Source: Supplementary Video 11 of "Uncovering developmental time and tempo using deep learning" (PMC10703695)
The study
The authors train a neural network (Twin Network) on images of normally developing zebrafish embryos. It gives a cosine similarity for any two embryo images, and they use it to stage embryos and compare their development.

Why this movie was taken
It is one of a series comparing untreated embryos with embryos in which one signalling pathway is altered, here Nodal, blocked with a small-molecule inhibitor. Left: plot of mean cosine similarity (axis 0.5 to 1.0; pale envelope, s.d.) of the Nodal-inhibited group to the untreated reference group against acquisition time in minutes; a red dashed line marks the current timepoint. The whole curve is drawn from the start. Middle: one untreated embryo (from a group of 44). Right: one Nodal-inhibited embryo, labelled "-Nodal" (from a group of 44). The embryo images are greyscale, with no colour marker. Both run from 2.0 to 26.0 hours post-fertilization, imaged every 2 min for 24 h. Embryo orientation may differ between panels. Scale bars 500 µm.

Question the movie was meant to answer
Does a Nodal-inhibited embryo look different from an untreated embryo of the same age, and if so, when and how?

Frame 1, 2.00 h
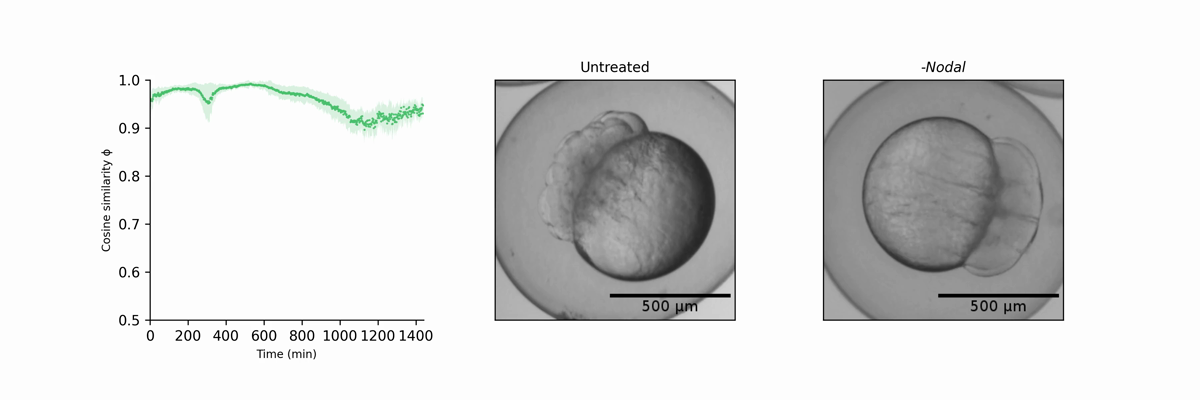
Each embryo is a cap of dividing cells, the blastoderm, sitting on one large yolk cell inside a clear chorion. At this stage maternal proteins and mRNAs drive fast, nearly synchronous cleavages without growth, so each round makes smaller blastomeres. The embryo's own genome switches on broadly at about 3 h. From other work, Nodal ligands then act at the blastoderm margin, binding activin-type receptors with the co-receptor Tdgf1 (Oep) and activating Smad2, which directs marginal cells to become endoderm and most head and trunk mesoderm. The inhibitor probably blocks the receptor kinase, so the experiment asks when losing those tissues changes the embryo's shape.

Both embryos are still cleaving, before Nodal is expected to matter. The untreated blastoderm bulges with many rounded blastomeres, while the -Nodal cap shows fewer, broader cells with smooth outlines. That embryo may be a division or so behind, or caught at another cell-cycle phase or viewing angle; an early Nodal effect is unlikely. The group curve, already drawn in full, starts near 0.96, dips briefly around 300 min (7 h post-fertilization), and sags to about 0.91 near 1,100 min (about 20 h), so the lasting divergence comes late.

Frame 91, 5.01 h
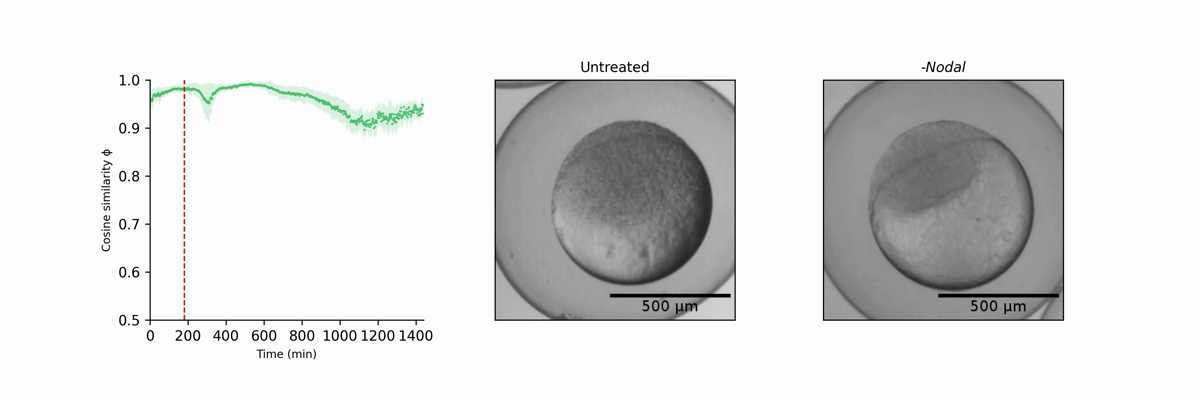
Both embryos have gone from cleavage into early epiboly, the spreading of the blastoderm over the yolk. By 3.5 h the blastomeres are too small to pick out easily, and the -Nodal cap has become as finely textured as the untreated one, so its coarser look at 2 h was not a lasting defect. From about 4 h the notch between cap and yolk fills in, and by 5 h each embryo is nearly one sphere, with its blastoderm margin advancing toward the vegetal pole.

From other work, this shape change comes from the surface layer spreading and the deep cells loosening and intercalating, while the yolk cell domes up beneath them. These movements largely proceed without Nodal. The untreated margin looks further down, but the differing tilts make a lag uncertain. Group similarity near 0.98 fits this: marginal cells are probably already missing Nodal's mesendoderm instructions, but their internalization, which would reveal the loss, is not yet visible.

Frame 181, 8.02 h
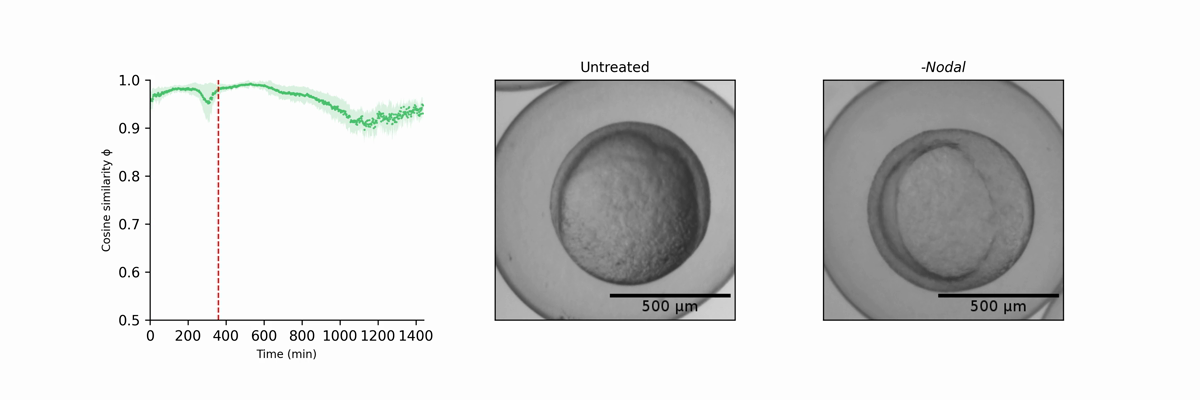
Both embryos are moving from epiboly into gastrulation, and the untreated one now shows an asymmetry that the -Nodal one lacks. By 6 h each has rolled animal pole toward us, so cells fill the view partly through rotation. At 6.5 h both show a circumferential band, probably the blastoderm edge-on near its margin. In the -Nodal embryo it thins from about 105 to 80 µm by 7.5 h, as expected if the blastoderm keeps spreading without Nodal.

From about 7 h the untreated band is thicker along one arc, where the outline also bulges by about 12 µm, probably the shield (dorsal organizer). The -Nodal band is also wider on one side until about 7.2 h, but it evens out by 7.5 h and its outline stays circular, so tilting explains it better. In other work, loss of Nodal signalling removes the organizer and nearly all mesendoderm [PMC2214732], so this band alone does not show internalization.

Group similarity dips to about 0.955 near 7 h and recovers to 0.98 by 8 h. Shallower dips at the same age in the companion retinoic acid and Shh comparisons suggest that rolling or stage timing explains part of it; shield loss could add the rest. Recovery means similar images, not restored mesendoderm.

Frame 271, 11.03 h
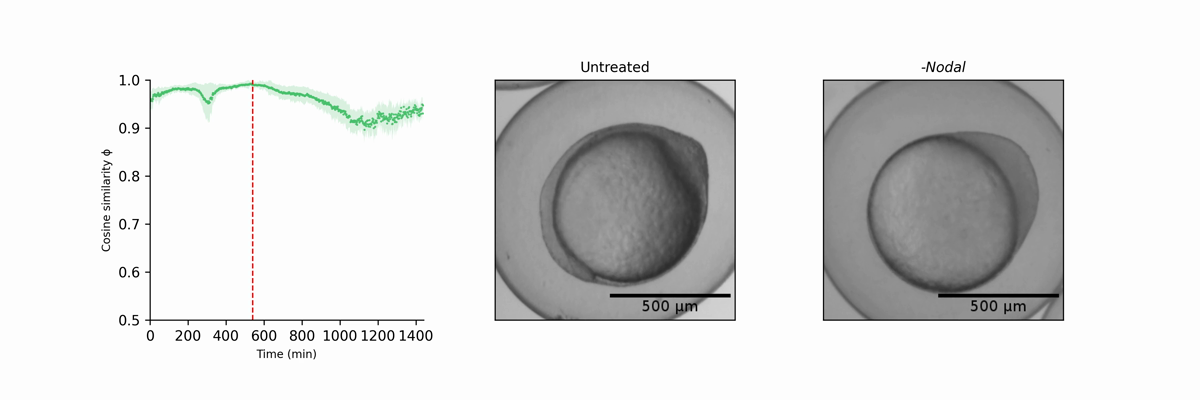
Both embryos have moved from late gastrulation to the start of segmentation, but their tissue is now arranged differently. The untreated blastoderm becomes a fairly even layer around the yolk by about 9 h, as expected near the end of epiboly. After 10 h its cells pile up into a pointed bulge at one end of the forming axis, probably the tail bud. By 11 h a second thickening, ending in a notch, lies across the yolk, probably the head rudiment with the polster at its front, so the axis has two ends. Convergence and extension of dorsal cells normally build this axis.

The rim across the -Nodal yolk leaves view by about 9.5 h, through epiboly, rolling or both. After that one smooth cap thickens, with no clear opposite bud. In other work, embryos lacking Nodal consist largely of neuroectoderm, whose convergence and extension are reduced [PMC7250581]. The cap is therefore probably neural ectoderm, though orientation could hide a bud.

Group similarity nevertheless peaks near 0.99, so it largely misses this early difference in tissue arrangement.

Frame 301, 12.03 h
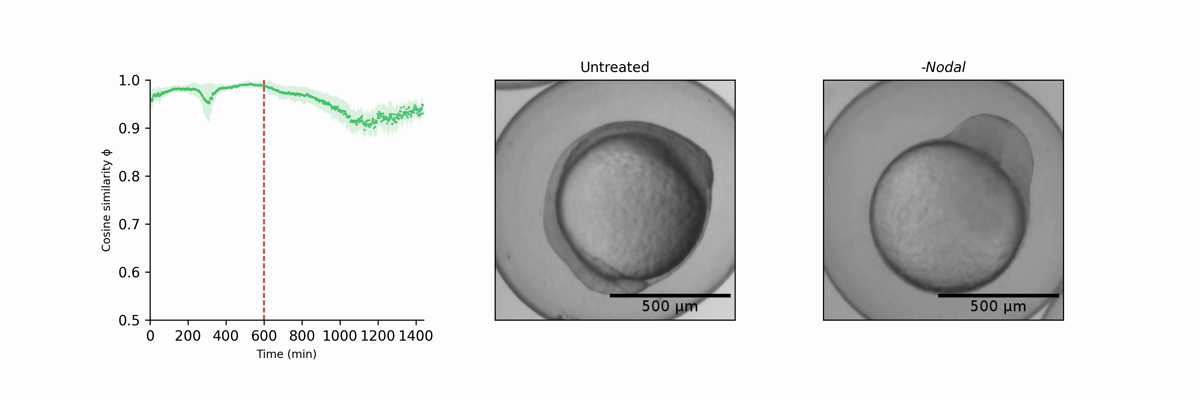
Both embryos are now shaping their axes, and the difference in tissue arrangement widens. In the untreated embryo the presumed head rudiment swells and pushes further along the yolk, its notch moving ahead of it, while the tissue leading into it thickens. The opposite end draws into a sharper tip, probably the tail bud. Continued convergence and extension, with progenitors kept in the bud, would lengthen this axis; somites cannot yet be made out with confidence.

The -Nodal tissue appears to heap up: its broad, crescent-shaped cap steadily becomes a taller dome on a narrower base, leaving more of the yolk's flank thinly covered. Converging neural cells, lacking the underlying mesoderm, probably gather into a thick, poorly ordered primordium; in other work mutants without Nodal signalling have an abnormally shaped neural primordium by 12 h [PMC4022452]. Part of the change could be rotation, and an axis seen end-on could hide its length and bud.

Group similarity has just passed its peak and begins to slip, still near 0.99, so the network is only starting to register the difference.

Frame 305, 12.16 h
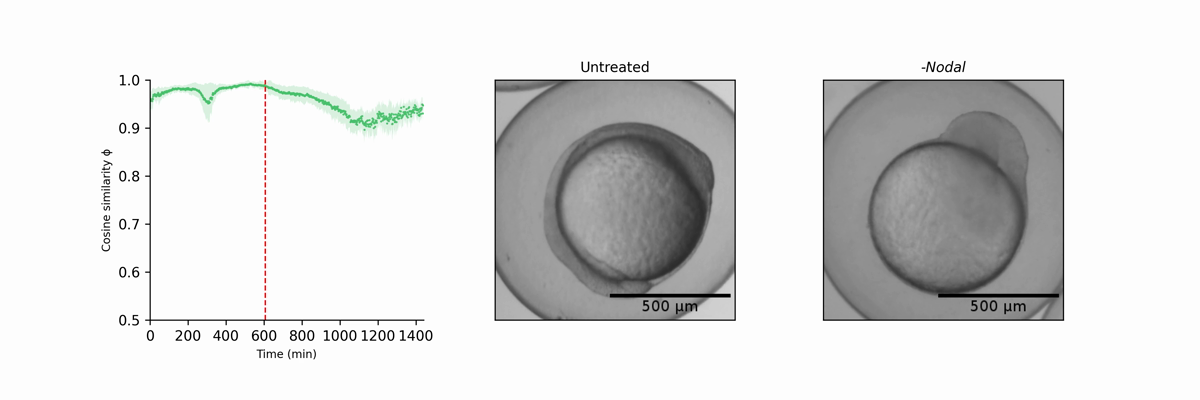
Little changes in eight minutes, which is only about a quarter of the roughly 30 minutes a zebrafish normally takes to make one somite. The untreated embryo keeps its form: head rudiment, trunk layer and presumed tail bud hold their places around the yolk, and the embryo's brief shift of about 20 µm and return is movement of the whole embryo, not growth.

The -Nodal tissue continues its slow reshaping. The outer flank of its dome draws inward by perhaps 20 µm and its top rises by a similar amount, while the yolk stays in place, so drift of the whole embryo is unlikely. Neural cells are probably still converging and stacking, although in other work cells without Nodal signalling fail to internalize normally into an orderly keel [PMC4022452]. A slight turn of the embryo could look the same. Group similarity stays near 0.99, so this contrast in axis shape still barely registers.

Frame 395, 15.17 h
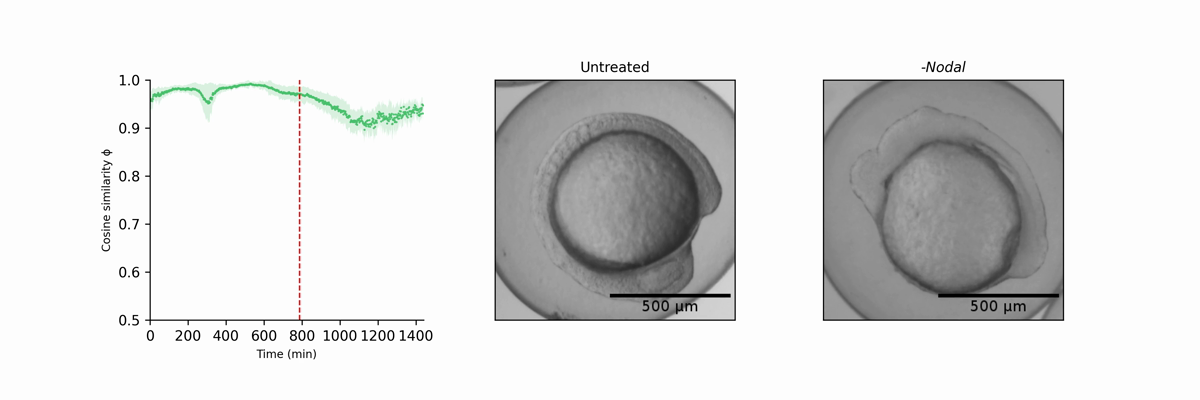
Both embryos are in segmentation, and the untreated embryo is now cutting its trunk mesoderm into somites. Boundaries appear from about 12.3 h, and roughly six blocks are visible by 13.0 h. That is faster than one somite per 30 minutes, so some had probably formed earlier and only now come into clear view. The row then lengthens, presumably as the segmentation clock and posterior differentiation front set off new blocks. An oval, probably the optic primordium, emerges in the notched head end; the other end, beyond smooth, probably unsegmented tissue, rounds up and becomes undercut as the tail bud.

The -Nodal embryo turns by 12.7 h, exposing an axis, so its earlier dome was probably foreshortened. One end becomes lobed, probably thick brain tissue; the other extends around the yolk, probably as a tail bud. No somites are discernible between them. In other work, embryos that cannot signal through Nodal lack trunk somites and notochord [PMC5745085], but neural tissue and some tail mesoderm remain. Group similarity falls only to about 0.97, as overall elongation remains shared.

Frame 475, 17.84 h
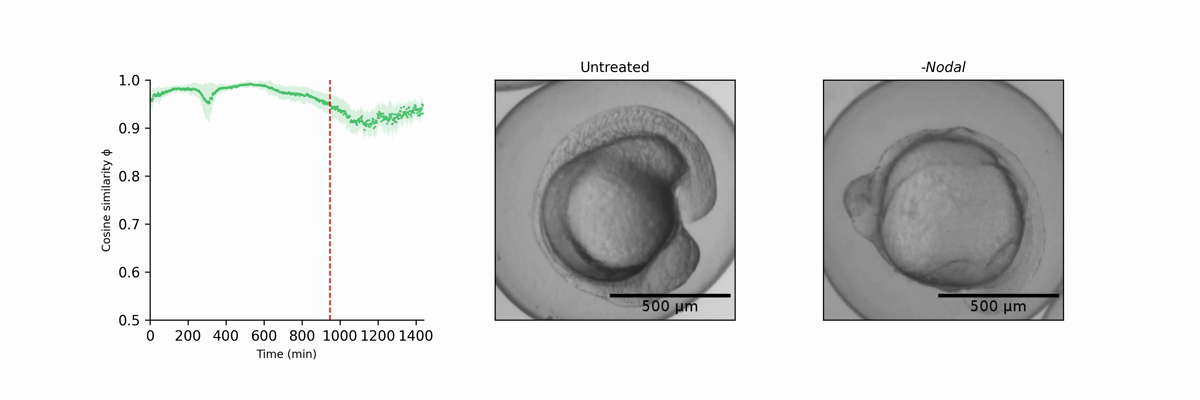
The untreated embryo is now freeing its tail and reshaping its yolk cell. Its tail bud, barely undercut at first, lifts off the yolk and by 17.8 h curls around a free tail roughly 200 µm long, while bud progenitors probably keep supplying tissue. Somite boundaries reach further back along the trunk, and the head becomes more sharply set off. From about 17 h the posterior yolk is pinched into a lobe beneath the trunk, probably the start of the yolk extension.

The -Nodal embryo shows no equivalent lobe: its yolk stays broadly round, no free tail is visible, and somites remain indiscernible. Its head condenses into a compact knob. Its tail-end bulge, still distinct at 15.7 h, passes into a flat, pale layer that curves on around the yolk and runs out of clear view, so the tail is probably still lengthening, or a slight turn has foreshortened it. Missing trunk mesoderm may delay normal yolk shaping, but orientation limits that inference.

Group similarity slips from 0.97 to about 0.95, consistent with tail and yolk shape now separating the groups.

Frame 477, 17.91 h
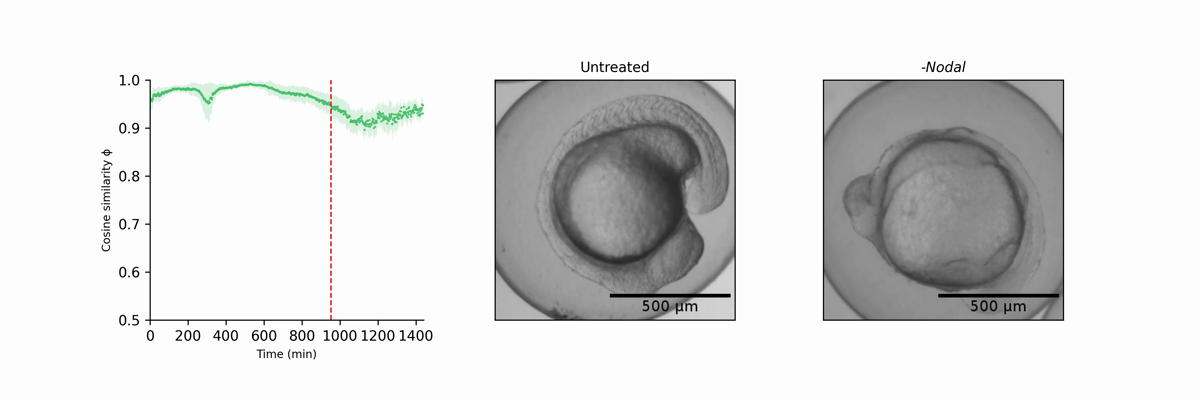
The untreated embryo abruptly rolls within the first two minutes, too fast for growth, then holds its new pose. The trunk along its flank comes into fuller profile, the somites read more clearly as chevrons, and lengthwise lines appear in the tail, probably the edges of notochord and neural tube. These tissues were already there and have turned into view. In other work, spontaneous coiling starts near 17 h, when spinal motor neurons begin exciting the first somite-derived muscle, so a twitch may have turned this embryo. No contraction is caught between frames, however, and the chorion shifts too, so passive movement is equally possible. The posterior yolk lobe persists after the roll, supporting a real yolk extension.

The -Nodal embryo keeps its head knob, round yolk and pose. Losing trunk muscle should limit coiling, but four still minutes cannot test that. Group similarity remains near 0.95.

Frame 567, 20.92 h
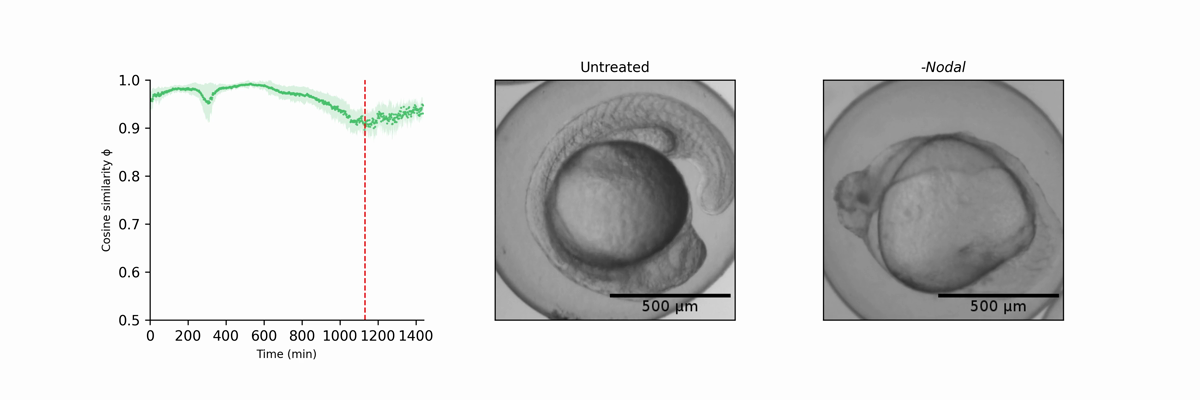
The untreated embryo is lengthening its tail, moulding its yolk and now moving repeatedly. By 19.4 h the broad posterior yolk lobe has narrowed into a finger-like yolk extension beneath the trunk, while the free tail uncurls and somite chevrons sharpen. It largely holds its pose until 19.5 h and is tilted by 19.6 h. From about 20.4 h it lies differently in almost every view four minutes apart: the head has swung to the opposite side of the yolk at 20.5 h, yet the embryo is close to its earlier pose by 20.9 h. Such reversals fit spontaneous coiling better than passive drift, although no contraction is caught directly.

The -Nodal embryo never flips, as expected if it lacks trunk muscle, though its yolk bulk could also hold it. Its yolk turns from round to angular without forming an extension, and pale tissue crossed by faint transverse lines spreads beside the new corner, probably the tail region. Its head knob becomes lumpier and darker in patches: eye or brain folding, or dying cells.

Group similarity falls to about 0.91, and its point-to-point scatter grows from about 19.5 h. The companion retinoic acid and Shh comparisons fall to about 0.90 at the same age, so posture from movement probably adds to the anatomical difference.

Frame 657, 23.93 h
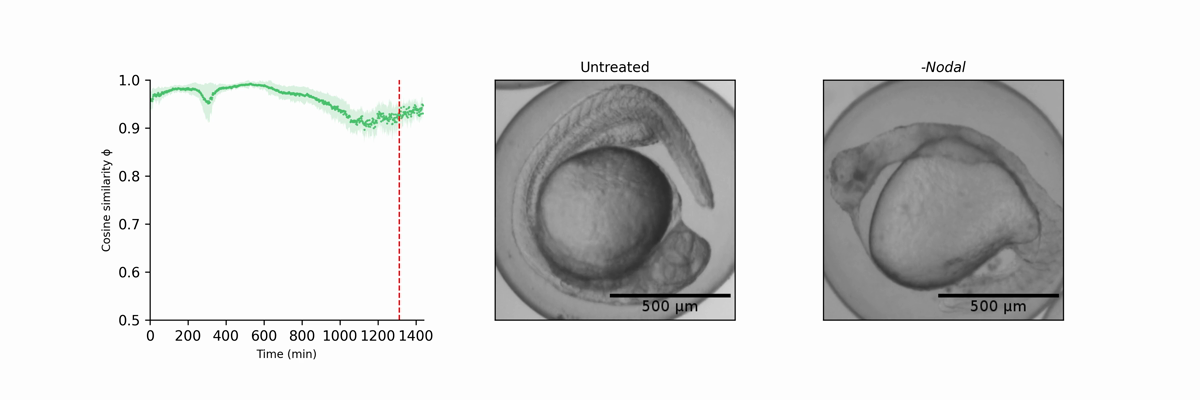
The untreated embryo keeps straightening and lengthening its tail while moving often. It changes pose between nearly all views four minutes apart, fitting the frequent spontaneous coiling expected as motor neurons drive trunk muscle. By 23.9 h the tail is nearly straight and tapered, probably as notochord cells inflate with vacuoles and the last somites form. The eye now shows a rounded lens, and at 22.4 h notches divide the brain into regions.

The -Nodal embryo never flips, but it does grow. Its head pushes away from the yolk on a thickening, smooth dorsal band, probably mostly neural tissue, with no trunk somites discernible. Its yolk corner draws out and the underside turns concave, so the yolk can be reshaped to some extent without normal trunk mesoderm. The tissue beside it is probably tail, and its transverse lines may be boundaries of tail somites; in other work mutants without Nodal signalling lose anterior somites first [PMC3102743].

Group similarity rises from 0.91 to about 0.93. A similar rise in the companion retinoic acid comparison suggests that it is not specific to Nodal loss; straighter bodies in both groups may make whole images more alike. It does not show that tissues recover.

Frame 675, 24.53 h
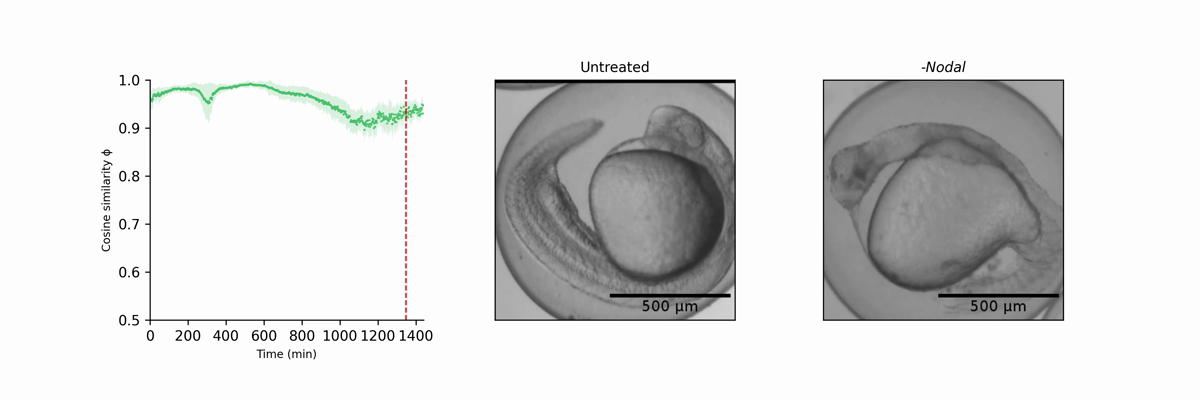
The untreated embryo is turning itself vigorously within the chorion, probably by strong coiling. At 24.0 h the tail folds back behind the yolk extension and partly leaves focus; it is open again by 24.1 h, and at 24.3 h the body is once more folded sharply near the end of the extension. Such folds could be active bends, but a tail pressed against the chorion would look the same in a still image. In other work, single coils last only hundreds of milliseconds, with spinal circuits exciting trunk muscle on one side [PMC8492062], so sparse frames catch few of them.

The embryo swings about a quarter turn between 24.26 and 24.33 h, nearly half a turn by 24.40 h, and about a third more between 24.46 and 24.53 h. The head-to-tail curve keeps its sense, so much the same flank probably still faces us.

The -Nodal embryo shows no bend or turn, and half an hour adds little visible growth. That fits missing trunk muscle, though one embryo cannot exclude motor neuron defects or its bulk restraining it. Group similarity stays near 0.93.

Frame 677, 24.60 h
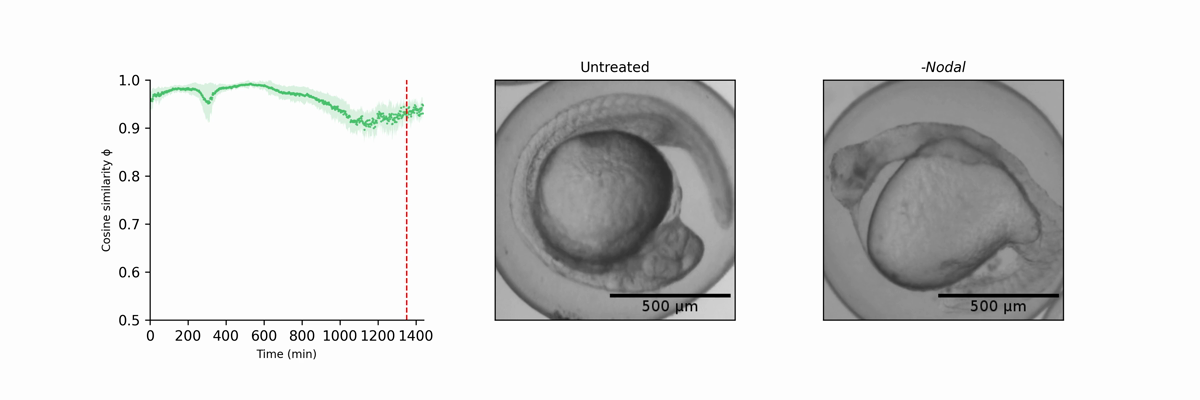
The untreated embryo turns again inside its chorion, probably driven by another coil of its trunk muscle. Within two minutes its head swings about a third of a turn, with trunk and tail following, and it then holds this pose to 24.6 h. Growth cannot act this fast. No contraction is caught, but a coil lasting about a second would easily fall between frames and leave only the new resting position.

The embryo has also rolled or tilted somewhat. Somites now appear as a row of blocks along the back, the yolk extension looks shorter and blunter, and the tail loses its internal detail as it leaves focus. These are the same tissues seen at another angle. The head-to-tail curve keeps its sense, so a full flip to the other flank is unlikely.

The -Nodal embryo stays still, consistent with absent trunk muscle, though four minutes adds little to that case. Group similarity remains near 0.93.

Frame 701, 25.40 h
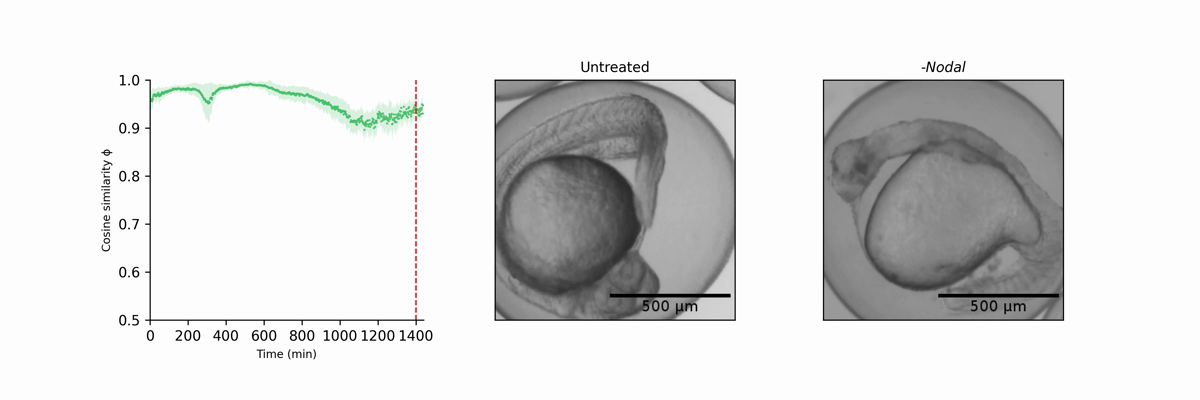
The untreated embryo is now turning itself so often that it seldom rests in one pose. It stays nearly still until 24.7 h, then lies differently in every eight-minute view, fitting repeated spontaneous coiling. The head-to-tail curve keeps its sense throughout, so the embryo probably turns mostly within its own plane.

Its tail lies across the yolk, almost to the head, at 24.9 h. Two other poses follow, and at 25.1 h it has returned to almost the same position; at 25.4 h the tail bends nearly at a right angle. Because coils last about a second or less, such frequent and recurring folds suggest that the chorion holds the lengthening tail bent at rest. Turning also exposes an oval with two specks in the hindbrain region, probably the otic vesicle with its otoliths.

The -Nodal embryo keeps its pose for these 48 minutes and grows little, again consistent with missing trunk muscle. Group similarity stays at 0.93–0.94 despite this contrast in behaviour, which a comparison of still images captures only indirectly, through posture.

